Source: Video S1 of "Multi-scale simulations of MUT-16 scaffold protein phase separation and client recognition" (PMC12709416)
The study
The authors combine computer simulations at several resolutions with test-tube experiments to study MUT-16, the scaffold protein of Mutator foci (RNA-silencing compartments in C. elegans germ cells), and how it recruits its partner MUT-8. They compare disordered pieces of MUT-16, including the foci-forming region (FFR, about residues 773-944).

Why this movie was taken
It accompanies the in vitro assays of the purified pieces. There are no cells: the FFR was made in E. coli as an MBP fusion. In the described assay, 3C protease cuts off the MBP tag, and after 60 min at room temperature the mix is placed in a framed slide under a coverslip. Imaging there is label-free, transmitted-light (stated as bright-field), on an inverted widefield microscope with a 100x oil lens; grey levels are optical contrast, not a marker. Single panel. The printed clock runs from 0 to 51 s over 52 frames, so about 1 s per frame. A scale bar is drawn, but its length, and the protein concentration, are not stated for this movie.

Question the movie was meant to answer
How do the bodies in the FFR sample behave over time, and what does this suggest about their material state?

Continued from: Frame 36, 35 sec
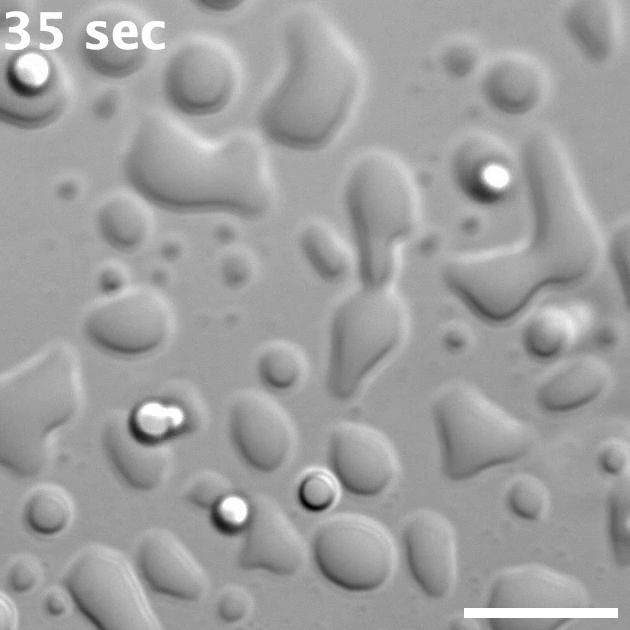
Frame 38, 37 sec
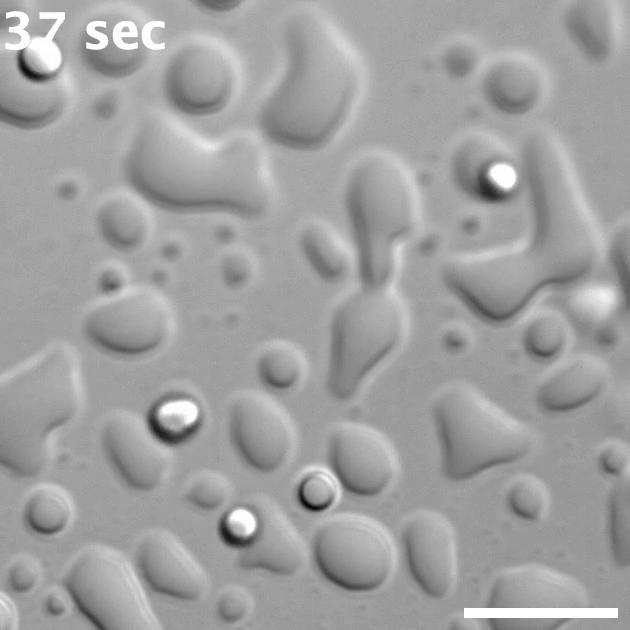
The two suspended FFR spheres near the lower left have very probably coalesced, the clearest sign yet of liquid behaviour. Their peanut-shaped outline shortens at 36 s and by 37 s is a single short oval, about 1.2 times longer than wide, with one continuous dark rim. It narrows along the pair's axis and widens across it, as expected when interfacial tension rounds a merged drop; one sphere sliding over the other would not explain the widening. The interior is still uneven, and the droplet now overlies a small condensate that may add to the rim, so a lasting single outline would confirm it.

The waist disappears within about three seconds of the border being lost. On the glass the same material relaxes more slowly: the lobe's notch has only softened, and the knob next to the large bent body has blended gradually since the start. Contact-line drag or partial pinning is therefore a likelier brake than bulk viscosity alone, unless surface-bound protein has stiffened.

The merged body uncovers the oval condensate intact. The central sphere drifts off its small oval toward the L-shaped body, so that pair was probably stacked. A third sphere slides onto the irregular condensate and leaves the small one whole.

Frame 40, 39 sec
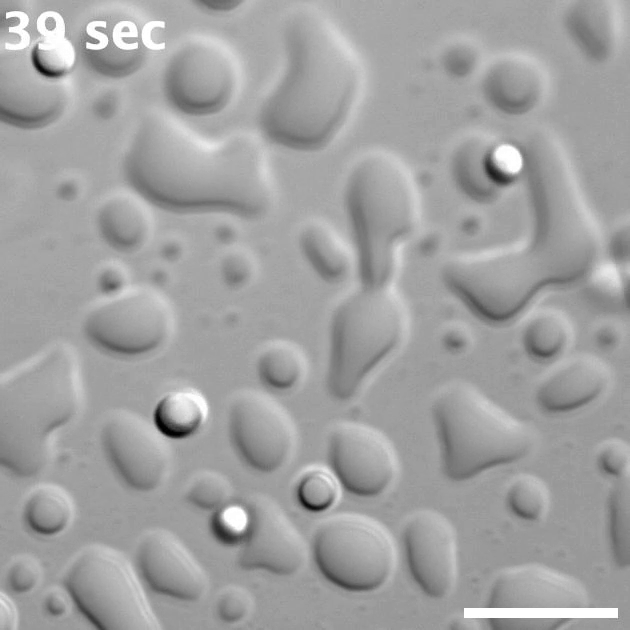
The two FFR spheres near the lower left have now almost certainly coalesced: the merged body keeps one outline through 38 s, still slightly elongated, and is round by 39 s, with no second rim or waist returning. Rounding thus takes about five seconds from loss of the border. Its interior becomes a smooth bright crescent at 38 s and mostly grey inside a crisp rim by 39 s, so it is probably sinking toward the glass, but it has not flattened. It has cleared the neighbouring oval, but it now covers the small condensate, which could contribute to its rim or be merging with it. Dense-phase FFR in these suspended droplets therefore flows and rounds up within seconds.

The central sphere moves up beside the L-shaped body's arm, uncovering the small oval's intact lower edge, which confirms stacking. A sphere over the irregular condensate steps forward, then back, consistent with Brownian motion. Near the right edge, a small round condensate's rim is opening toward the elongated body below it, probably a new join on the glass. The dark edge between the lobe and the flat condensate is now very faint, so that chain has probably become continuous.

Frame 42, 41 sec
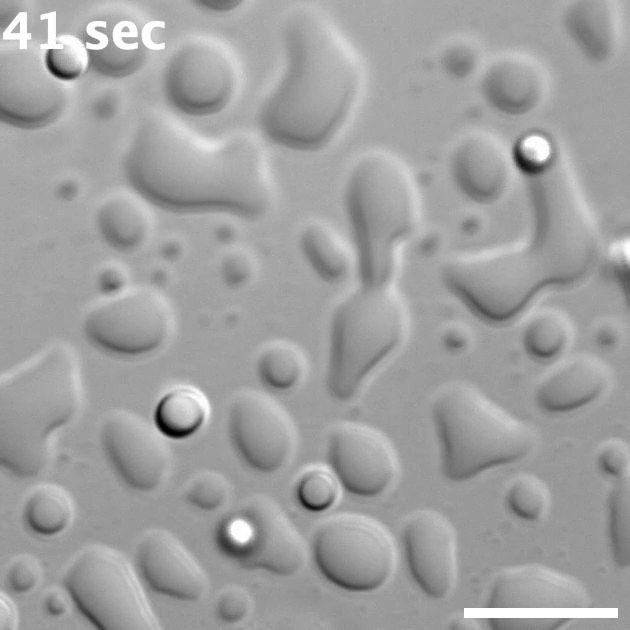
The droplet made by coalescence near the lower left has probably now landed. It was still travelling before 39 s, but has barely moved since, while its interior has become more evenly grey inside a crisp, circular rim. This repeats the loss of bright spot and arrest of the sphere that landed at the lower centre. The single round outline persists, which further supports fusion of the two liquid FFR droplets, although the small condensate beneath is completely hidden and may be covered or absorbed. Its outline has not widened, so adhesion to the glass seems to come before any lateral spreading. The lower-centre droplet likewise keeps its outline while its rim slowly fades, much as the first landed droplet's did.

The central sphere slips off the small oval, leaving it whole, and onto the tip of the L-shaped body's arm, mostly in the last second. It stays round and refractile, so this is overlap, not fusion. The sphere on the irregular condensate gains a blurrier dark halo, so it has probably risen slightly. The round condensate at the right edge stays open to its elongated neighbour. Other angular settled bodies, such as the triangular one, keep their shapes.

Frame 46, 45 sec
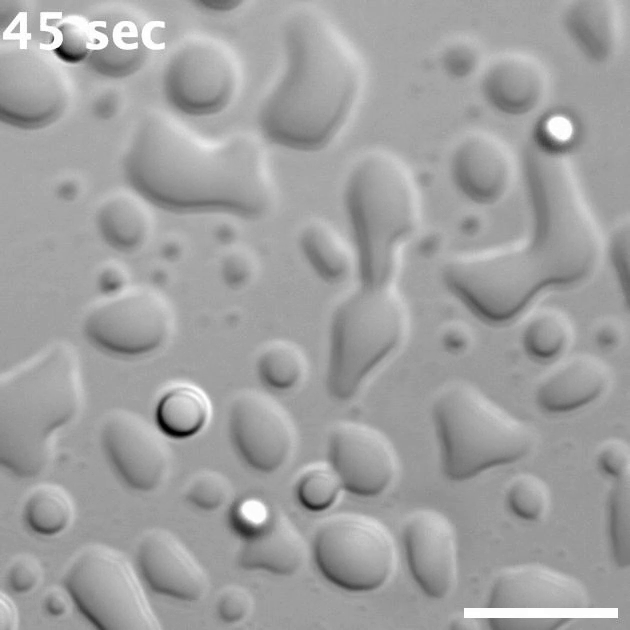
The FFR droplet that landed at the lower centre has probably begun to coalesce with the oval condensate beside it. Its interior and rim have been losing contrast steadily since it landed, without a widening outline, as the steep sides of a drop would during gradual wetting. Between 42 and 45 s the rim facing the oval disappears, the oval's edge opposite it fades, and the droplet's lower margin meets the oval's at a small corner, so a neck is opening; a notch still separates them above. The neck appears about twelve seconds after the droplet stopped, compared with about three to five for the first landed droplet. Slow drainage of the film between the bodies, or a wider gap to close, could explain the difference.

The coalesced droplet near the lower left stays in place, round and crisp-rimmed, and its outline has not spread.

The central sphere crosses the tip of the L-shaped body's arm without deforming it; its rim blurs, so it is probably rising. The sphere over the irregular condensate uncovers an intact lower corner. The lobe's notch is still present but shallower than when first seen, so relaxation on the glass continues slowly.

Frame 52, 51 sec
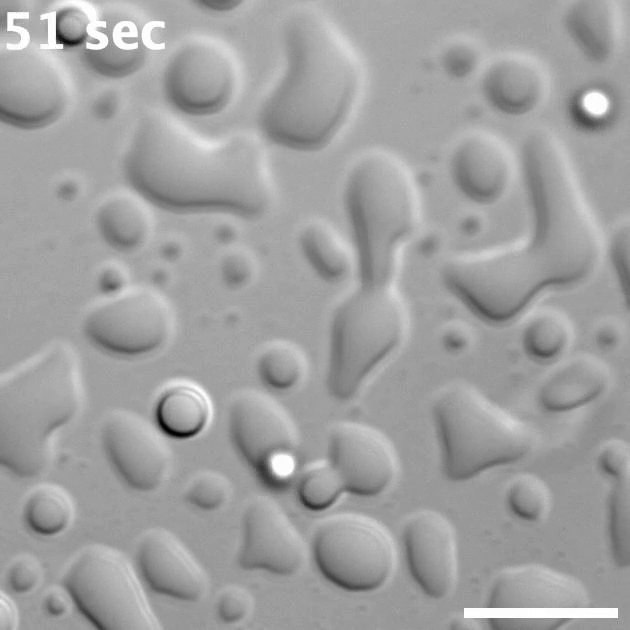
The neck between the lower-centre droplet and the oval condensate beside it is widening. From 46 s to 51 s the edges between them fade further and the droplet's lower margin curves straight into the oval's, while its far rim and a notch above remain. The join persists for several seconds with no suspended sphere covering it, so contact on the glass bridges adjacent FFR bodies but leaves them only partly rounded, much like the lobe seen earlier.

The sphere on the irregular condensate leaves its corner intact, skirts the landed droplet and overlaps another oval's end. The central sphere clears the L-shaped arm, whose tip is whole, confirming stacking. A grey-centred sphere near the upper left, which was still creeping, slows and loses rim contrast by 51 s, so it is probably landing too.

The coalesced droplet stays round. Compared with the start, the knob next to the large bent body has nearly blended into its main lobe and the L-shaped body's lower arm has shifted slightly, whereas the triangular and most other settled bodies are unchanged. Together, the movie favours liquid FFR condensates whose relaxation on the glass is slow and uneven, probably through contact-line pinning, although surface stiffening cannot be excluded.

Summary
MUT-16 FFR chains form a dense phase on their own, with no cell present, probably through many weak contacts once MBP is removed. Large, smooth-edged condensates are already settled on the glass at 0 s, and suspended droplets drift above them by weak flow and Brownian motion. Most apparent contacts were droplets passing overhead. One droplet landed by about 9 s, opened toward an oval condensate by about 14 s and became a lobe, whose tip then lost its boundary with the flat condensate between about 23 and 39 s, making a three-body chain. Two suspended droplets met, shared an outline at 34-35 s and were round by 39 s; their product stopped near there. It ended where a small condensate had lain, so it may cover or have absorbed that body. Another droplet landed by 32 s, lost relief steadily and bridged to an oval from about 43-45 s.

Some bodies settled from the start also relaxed. The knob next to the large bent body blended into its main lobe throughout the movie, and the L-shaped body's lower arm shifted slightly. Most others, such as the triangular one, kept their shapes.

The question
FFR condensates behave mainly as viscous liquids: droplets coalesce, round up and wet glass. The movie answers this partly, though it favours liquid over solid. The best evidence is the suspended pair, peanut-shaped at 35 s, a short oval at 37 s and round from 39 to 51 s, although the condensate beneath complicates its final stage. The lobe at 14, 26 and 51 s, the fading knob and the neck opening at the lower centre from 43 s show slower coalescence on glass. Angular bodies that do not relax suggest pinning, but ageing or surface stiffening remains possible. In worm germ cells, MUT-16 foci also look liquid-like, but only about 35% of the fluorescence returns after bleaching (PMC6072111), so a less mobile fraction may exist there. This movie gives no viscosity or internal mobility, and says nothing directly about germ cells.

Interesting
1. Landed droplets lose relief gradually without widening. The first two faded over several seconds to more than ten, while the coalesced one still looks crisp at 51 s. Growing contact beneath an unchanged outline would explain this; film drainage or slow protein adhesion could set the rate. Moderately sure; compare passivated and bare glass using interference-reflection microscopy.

2. Landing droplets may build irregular bodies by bridging neighbours. The oval, lobe and flat condensate form a chain, and near the right edge a round condensate opens to the elongated body below by about 39 s, shortly after a bright droplet drifted over that body. Fairly sure for both joins, but not that the droplet caused the second. Mixing droplets carrying two dyes would show whether contents mix.

3. Fusion seems faster in suspension (about five seconds to round) than on glass, where the knob and the lobe's junction took more than ten seconds to fade halfway. Contact-line drag could explain this, or an aged surface layer; sizes also differ. Tentative; measure size-scaled fusion in optical traps and FRAP in settled bodies of known age.

